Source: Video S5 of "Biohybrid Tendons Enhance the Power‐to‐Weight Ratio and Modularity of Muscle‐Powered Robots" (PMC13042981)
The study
The authors engineer strips of skeletal muscle from mouse C2C12 myoblasts in fibrin/Matrigel, bond a tough PVA:PAA hydrogel "tendon" with a polyurethane backing to each end, and mount this muscle-tendon unit (MTU) on machined flexure skeletons to study force transmission.

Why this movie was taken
It belongs to the tests on a stiff two-armed gripper skeleton (low-density polyethylene, 14.7 N/m, about 50 times stiffer than their other skeleton), whose long arms are designed to amplify muscle displacement about 2.8 times. The cells carry the light-sensitive channel ChR2[H134R] and a TdTomato tag; muscles are stimulated with pulsed 470 nm light. Filmed in colour with a phone on a stereoscope; no fluorescence readout. There is one view at a time: the first frame shows the MTU between two pins (pin diameter on the flexures about 1 mm); the last is a different close-up, probably the gripper arm tips. Stimulation frequency, playback speed and whether the tendons are clamped are not stated for this movie; no scale bar or clock is visible in these two frames.

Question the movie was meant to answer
What, if anything, do the muscle and the gripper arms do during light stimulation, and how large and regular is any movement?

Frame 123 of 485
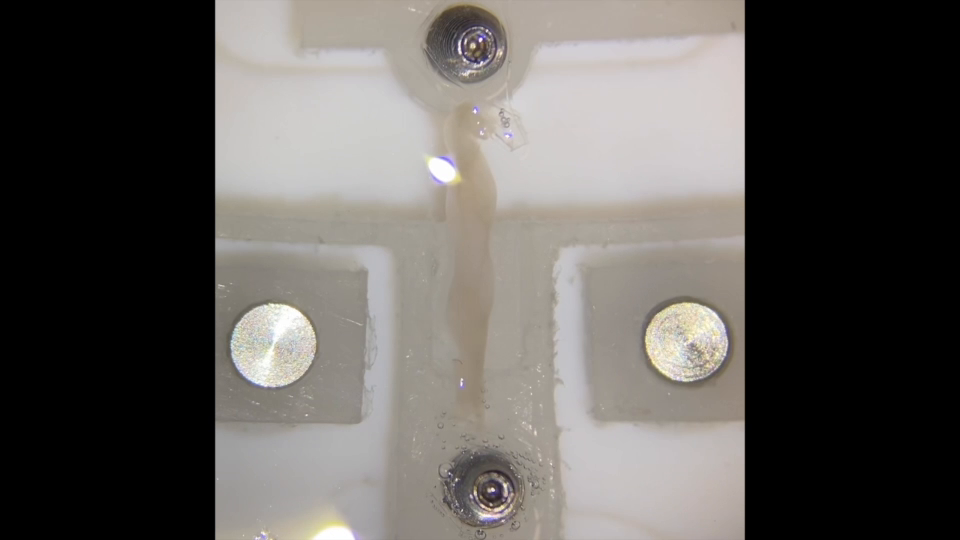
The actuator here is a living strip of skeletal muscle: C2C12 myoblasts, normally fused into multinucleated myotubes, held in a fibrin/Matrigel matrix. At each end, a tough hydrogel tendon should carry its force to the pins and into the stiff gripper. When 470 nm light opens ChR2, cations enter and depolarise the membrane. In skeletal muscle this triggers calcium release from the sarcoplasmic reticulum, and myosin then pulls on actin until the calcium is pumped back. Separate light pulses should give twitches, while closely spaced pulses would let the force fuse and hold. The test is whether that force can bend a 14.7 N/m skeleton enough for its long arms to enlarge the movement.

The muscle spans most of the gap between the two pins as a continuous, pale band, roughly 4 mm long and 0.5 to 0.6 mm wide if the pins are about 1 mm. Its edges undulate and its upper end bends beside a clear flap, probably tendon hydrogel, so passive tension may be uneven, although compaction during culture could also give this shape. The muscle is unlit, but it is probably finishing a twitch rather than resting: the clip opens with its upper end settling back toward the upper pin by about 2 µm between frames 121 and 123, and with the camera's exposure still recovering, as it would just after a flash.

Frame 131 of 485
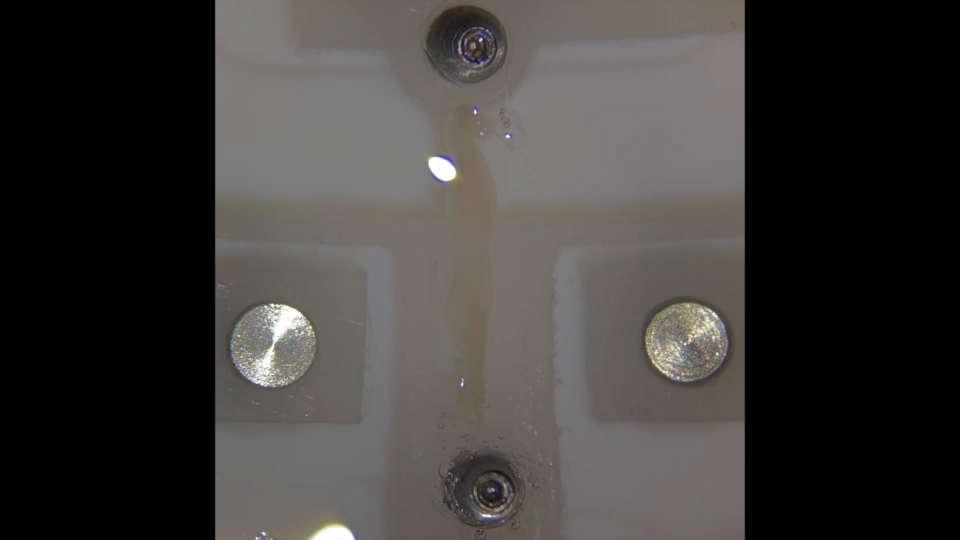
The muscle receives the first optical stimulus visible in this clip, a brief 470 nm flash that lights the whole strip at frames 128 to 130, and answers with a small twitch. With so much of the tissue lit, ChR2 should open in myotubes along its length at nearly the same time, depolarising them together rather than relying on a signal to spread between fibres.

By frame 131 the muscle's upper end has moved toward the lower pin by about 7 µm, if the pins are 1 mm wide, and its lower end has swung sideways by about 10 µm. The lower-end shift is near zero in the first lit frame, grows through the next two while the light is steady, and carries on into the dark, so it is movement of tissue and not a change of lighting. The lag of a frame or two is what depolarisation, calcium release and the build-up of cross-bridge force would produce.

The stroke is too small to notice by eye because the stiff skeleton holds the muscle almost isometric. The lower pin does not shift measurably.

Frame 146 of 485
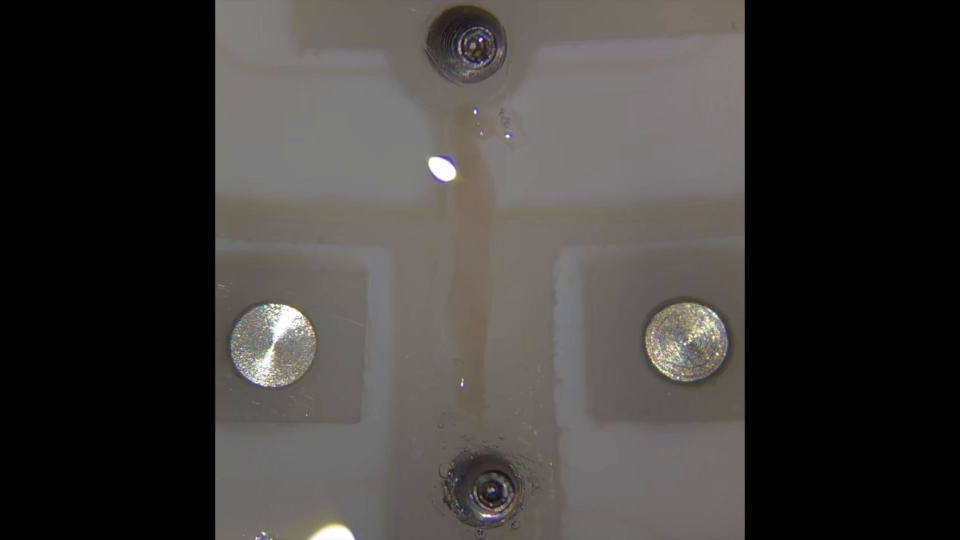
The muscle completes its first twitch and, after a second light pulse at frames 143 to 145, begins another. From frame 131 the upper end stays displaced for about two frames, is roughly halfway back near frame 135, and has settled by about frame 140. That is the course expected as myotubes pump calcium back into the sarcoplasmic reticulum and cross-bridges detach. The relaxation is complete before the next flash, so these are separate twitches and not a fused contraction.

At frame 146 the upper end has again moved toward the lower pin by about 6 µm and the lower end has swung sideways by about 10 µm, on the 1 mm pin scale. The response therefore follows the light and repeats at nearly the same size.

Most of this is internal shortening and bending of the strip. The skeleton yields far less: at 14.7 N/m, 0.1 mN would move the attachment only about 7 µm, and the upper pin shifts by no more than about 2 µm, close to the measuring error. The distant arm tips should show the transmitted part better.

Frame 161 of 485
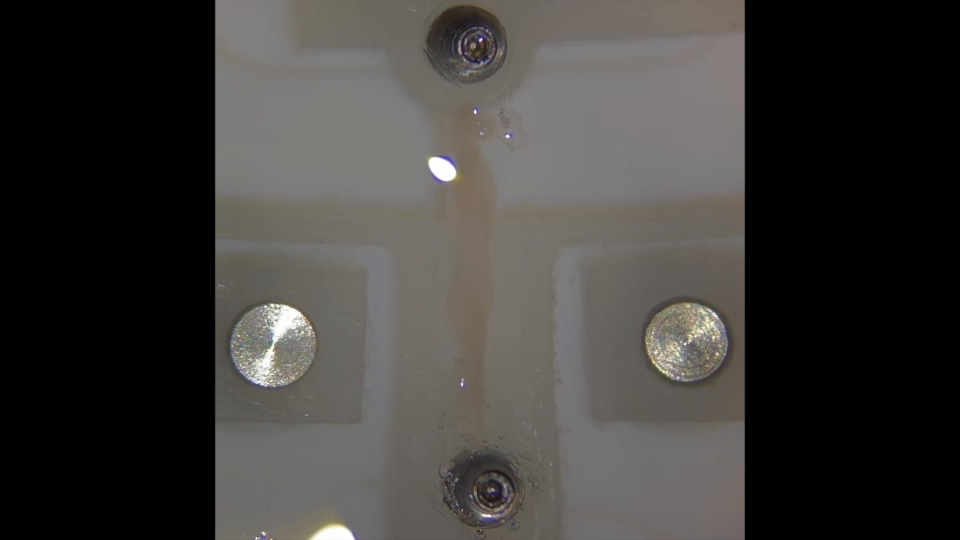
The muscle relaxes from its second twitch and is driven into a third by light at frames 158 to 160, exactly 15 frames after the second. If the movie plays in real time at about 30 frames per second, that is 2 Hz, which leaves the myotubes enough of the gap to clear calcium and relax.

Between frames 146 and 157 the displaced ends of the strip return to their resting places. At frame 161 the same shift reappears, about 6 µm at the upper end and about 10 µm sideways at the lower end. Because each twitch starts from the same rest position, contractions are not summing.

The bends do not straighten visibly during the twitch, but the strip flexes slightly along them, with the upper end moving one way and the lower end sideways. The waviness is therefore probably a shape set during compaction, in a strip that contracts along a bent path. Some force may go into flexing the tissue instead of pulling on the pins, although this view cannot measure how much.

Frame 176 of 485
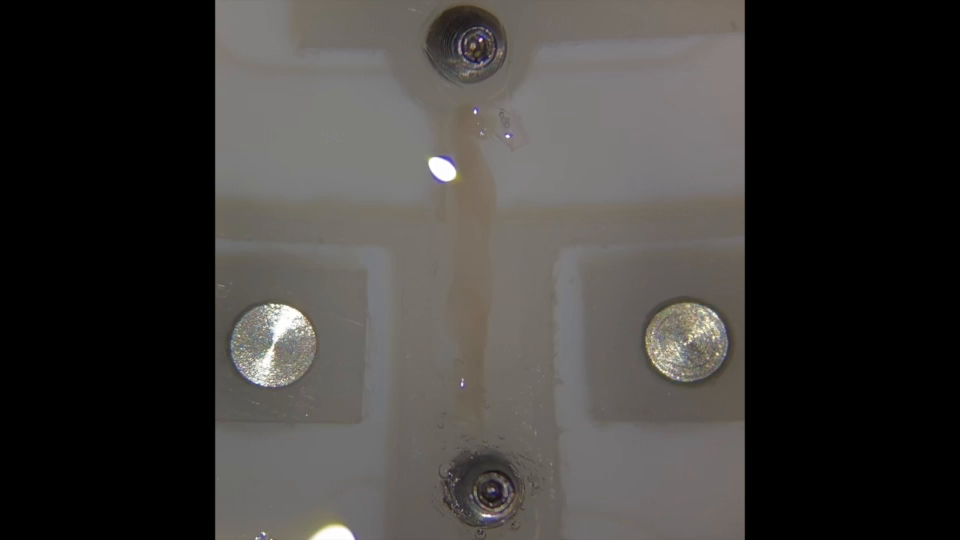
The muscle passes through another full contraction and relaxation and then twitches a fourth time, after light at frames 173 to 175. The 15-frame rhythm holds.

The dark gap tests relaxation directly. From frame 161 the muscle's ends stay displaced for a couple of frames, are about halfway back by frame 165 and are at rest by about frame 170. At real-time playback the twitch would peak about 0.1 s after light onset and halve roughly 0.1 s later, a time course that fits calcium release followed by reuptake. At frame 176 the ends are displaced again by the same amount as after the third pulse.

The clear flap beside the upper end moves with the muscle, which supports its being tendon hydrogel bonded to the tissue. The muscle end shifts several micrometres while the upper pin shifts by 2 µm at most, so the soft link between them probably takes up part of the stroke.

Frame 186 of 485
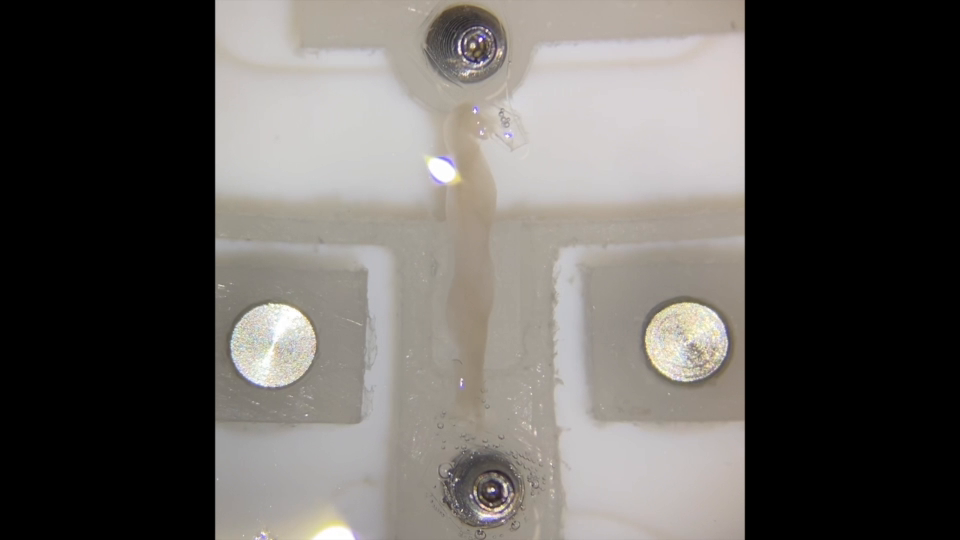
The muscle relaxes from its fourth twitch during this dark gap. Its upper end, displaced at frame 176, is about halfway back by frame 180 and at rest by about frame 185, and the sideways swing of the lower end fades on the same schedule. The clear flap returns with it. Calcium reuptake and cross-bridge detachment are thus finished before the next pulse is due.

No second movement interrupts the return, so the strip shows no spontaneous twitch in this gap, although it is fully relaxed for only a few frames. The lower pin and the two mounting pins beside the muscle do not follow this relaxation.

As the exposure recovers, a faint straight-edged outline appears beside the muscle's lower half. It could be the tendon hydrogel or its backing overlapping the tissue, which would spread force over a long bond, but a machined edge in the skeleton would look similar.

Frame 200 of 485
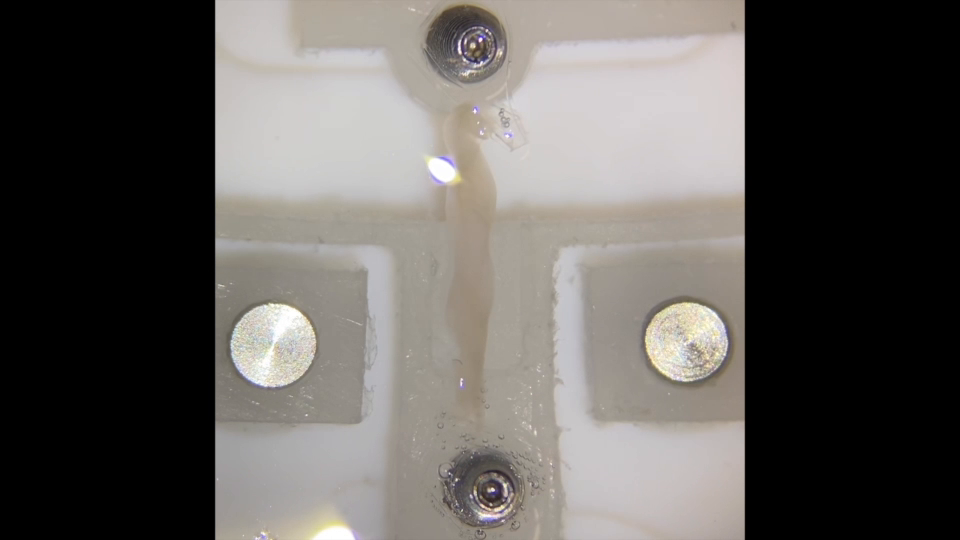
The muscle twitches a fifth time, after light at frames 188 to 190, and relaxes again by frame 200. Its upper end is displaced by about 6 µm at frames 191 to 193, is halfway back near frame 195 and has reached rest by about frame 199, with the lower end following.

The light looks stronger around the upper half of the strip than near its lower end, although glare and the reflective background make the true dose uncertain. If it is uneven, ChR2 could recruit the upper myotubes more strongly, and these would shorten and stretch the less active tissue below even with both ends held. The two ends do move differently, the upper mainly along the strip and the lower mainly sideways. Uneven activation could contribute, but so could the bends in the strip.

Five pulses give five similar twitches, without growth or clear fading.

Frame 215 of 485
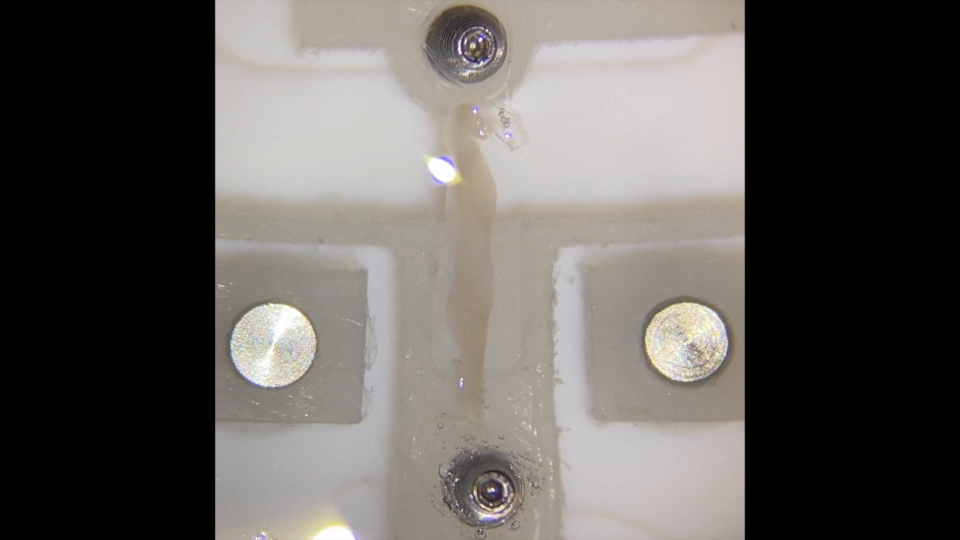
The muscle twitches a sixth time, after light at frames 203 to 205, and is back at rest before frame 215. The lower-end swing is already most of the way to its peak in the last lit frame, and both ends are fully displaced at frames 206 and 207. At real-time playback, force would then peak about 0.1 s after ChR2 opens.

The skeleton barely yields while this happens. The lower pin is unmoved once the light is off, and the upper pin shifts toward the lower one and sideways by at most about 2 µm, a movement that recurs after each pulse but is near the limit of measurement. The myotubes are thus working almost isometrically: the tissue shortens and bends by several micrometres, and only a small part of that reaches the pins.

Across the six pulses the sideways swing at the lower end varies by only a few per cent, so excitation and contraction both follow the light reliably. Whether the transmitted part can be seen at the arms is a question for the far end of the skeleton.

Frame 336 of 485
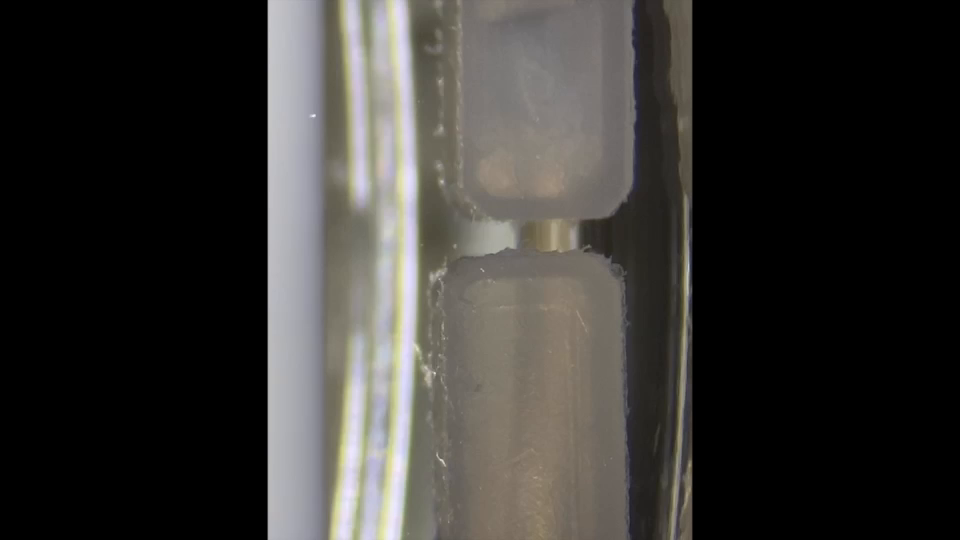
The muscle's output is now being read at the far end of the skeleton: the title card names this view as the gripper, and two blunt arm tips face each other across a narrow gap. No muscle is in view, so the arms must report its contraction. When myosin pulls on actin, the force has to pass through the hydrogel tendons and bend the flexure before the tips can move.

The designed 2.8-fold gain would turn the 7 µm attachment shift estimated for 0.1 mN into about 20 µm at each tip, if that gain applies per arm. This makes it a more sensitive test of nearly isometric twitches, although slip or stretch in the tendons would reduce the movement.

This first frame gives only a starting gap, and no light flash is evident. A gap that changes in time with the pulses would support real contraction, whereas both tips drifting together would suggest movement of the bath or camera. Because this is a separate clip, its timing cannot be tied to the six earlier pulses.

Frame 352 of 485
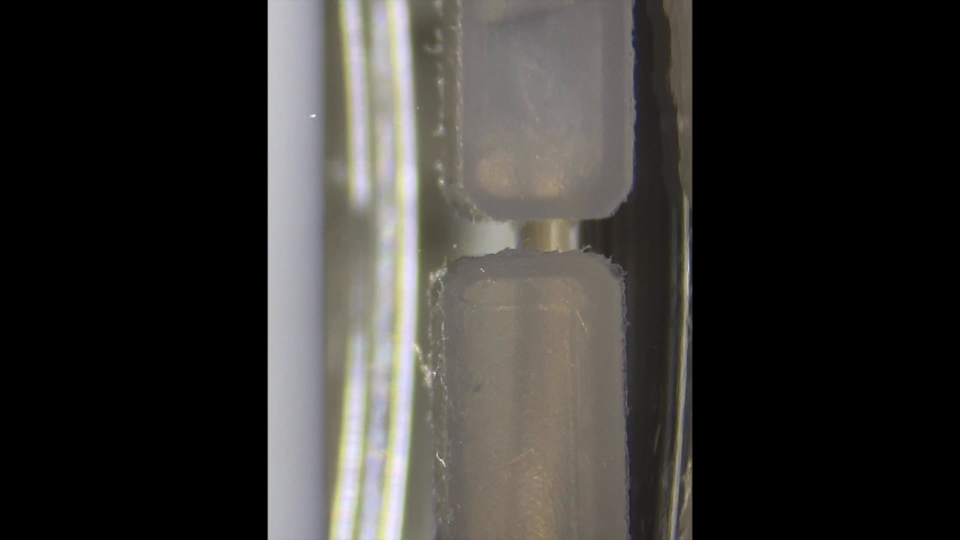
The muscle, out of view, probably receives another brief pulse here, and its contraction now reaches the gripper. Light is on the arms at frames 338 to 340. The lower arm starts toward the upper one in the last lit frame, is closest at frame 341, and springs back until the gap is near its starting width by about frame 348. The gap narrows by about 4 per cent, or 0.7 per cent of a tip's width, and the upper arm stays still within measuring error.

This is the rise and fall expected of a twitch: myosin pulls, the tendons pass the force on, the flexure bends, and as calcium is pumped back the skeleton recoils. Because one arm moves while the other and a stationary speck beside the gap do not, bath or camera motion cannot explain it.

If a tip is 1–3 mm wide, the stroke is about 7–22 µm, which is small enough to escape the eye. Why only one arm moves is unclear; the other may be tied to a fixed attachment.

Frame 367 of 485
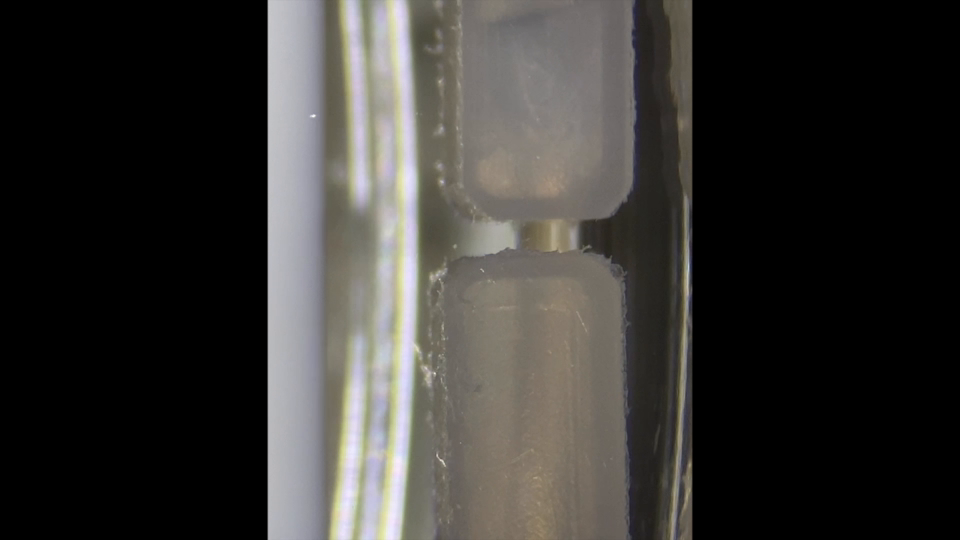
The muscle, still out of view, probably gets its second pulse of this clip and delivers a second stroke to the gripper. Light is on the arms at frames 353 to 355, exactly 15 frames after the previous flash, which matches the rhythm in the muscle view and suggests the same protocol.

The lower tip barely moves in the first two lit frames, covers roughly half its travel by frame 355 and is closest to the upper tip at frame 356. It is about halfway back near frame 360 and fully back by about frame 363. At real-time playback that is a rise of roughly 0.1 s and a half-relaxation of about 0.13 s, a course set by calcium release and reuptake and perhaps slowed a little by the flexure and bath.

The gap again narrows by about 4 per cent, nearly the same as before, and then reopens to its resting width, so force is not summing. A steady passive pull could still preload the flexure unseen.

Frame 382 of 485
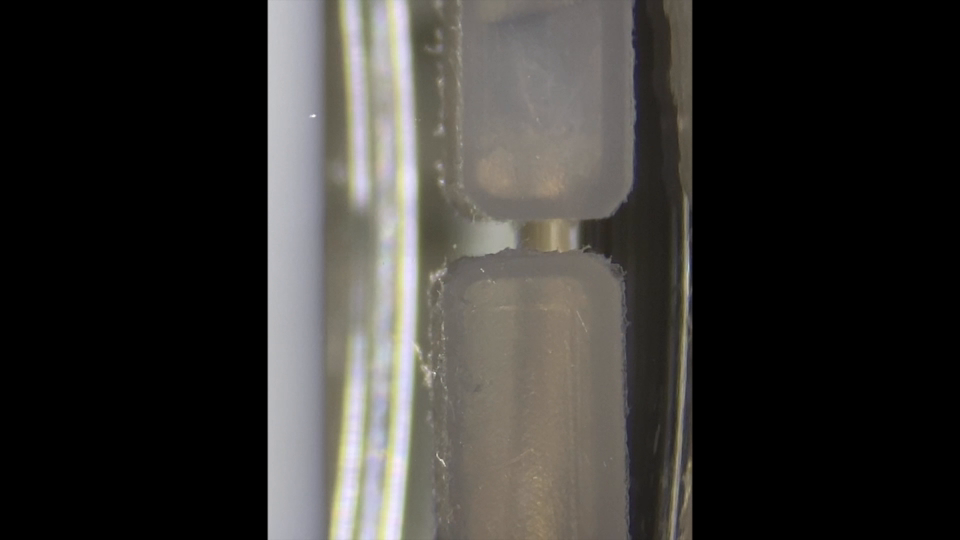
The muscle, still out of view, probably receives its third pulse of this clip and again pulls the lower arm toward the upper one. Light is on the arms at frames 368 to 370, the lower tip is closest at frame 371, and it has largely recoiled by about frame 378. The stroke is again about 4 per cent of the gap, so the myotubes are releasing and recovering calcium once per pulse within the dark gap.

The lower arm moves as a stiff body: the marks near its tip and those further along its length shift by nearly the same amount and at the same time, almost straight toward the other arm with hardly any sideways motion. That argues against twisting or local bending of the tip, and fits a flexure bending elsewhere and carrying the arm with it. The upper arm stays still within measuring error.

Three pulses give three closely similar strokes, which makes measuring error an unlikely source. The response neither builds with repetition nor skips a pulse.

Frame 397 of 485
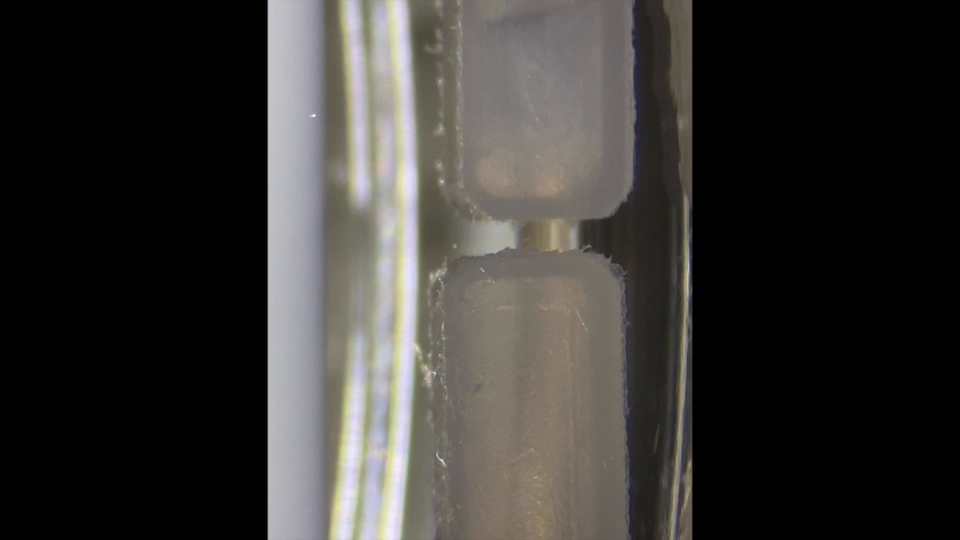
The muscle, still out of view, probably receives its fourth pulse of this clip and moves the gripper a fourth time. Light is on the arms at frames 383 to 385, the lower tip is closest to the upper one at frame 386, and it recoils over the next eight or so frames as the myotubes pump calcium back.

The stroke allows a rough force estimate. On the guessed tip size it is about 7–20 µm, and dividing by the designed 2.8-fold gain gives about 2–7 µm at the attachment. Against 14.7 N/m that is a transmitted twitch force of roughly 0.03–0.1 mN, if the gain applies to this one arm. In other work, engineered skeletal-muscle actuators gave average forces of about 145 to 245 µN, and an optogenetic design up to 300 µN (PMC12266124), so a weak but living contraction, shown as a tiny stroke on so stiff a skeleton, is plausible. Light on the arms does not prove that the unseen muscle is fully lit, so this need not be its maximum.

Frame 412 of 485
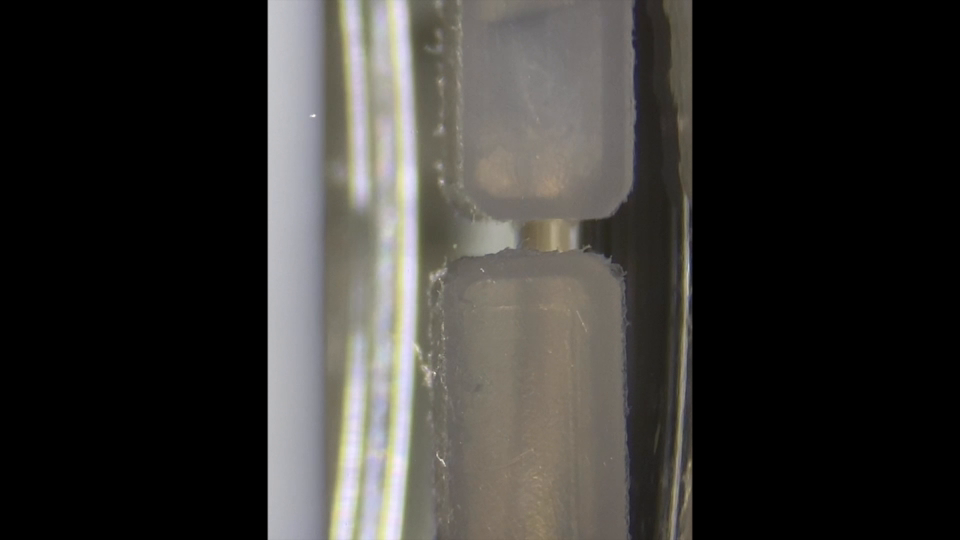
The muscle, still out of view, probably receives its fifth pulse of this clip and again closes the gripper slightly. Light is on the arms at frames 398 to 400, and all five flashes are exactly 15 frames apart. The lower tip is closest at frame 401, halfway back near frame 405, and at rest by about frame 409.

The five strokes agree to within about a tenth of their size, each starting and ending at nearly the same gap. Excitation, calcium release and force are thus reproducible from pulse to pulse, and relaxation keeps pace with the drive. The resting gap has not drifted since the clip's first pulses by more than a small fraction of one stroke, so there is no visible build-up of tension or creep in the flexure.

In other work, mouse soleus driven through ChR2 partly fused its twitches at 10 Hz and fused them fully above 30 Hz (PMC4475236), so separate twitches at this slower drive are what would be expected.

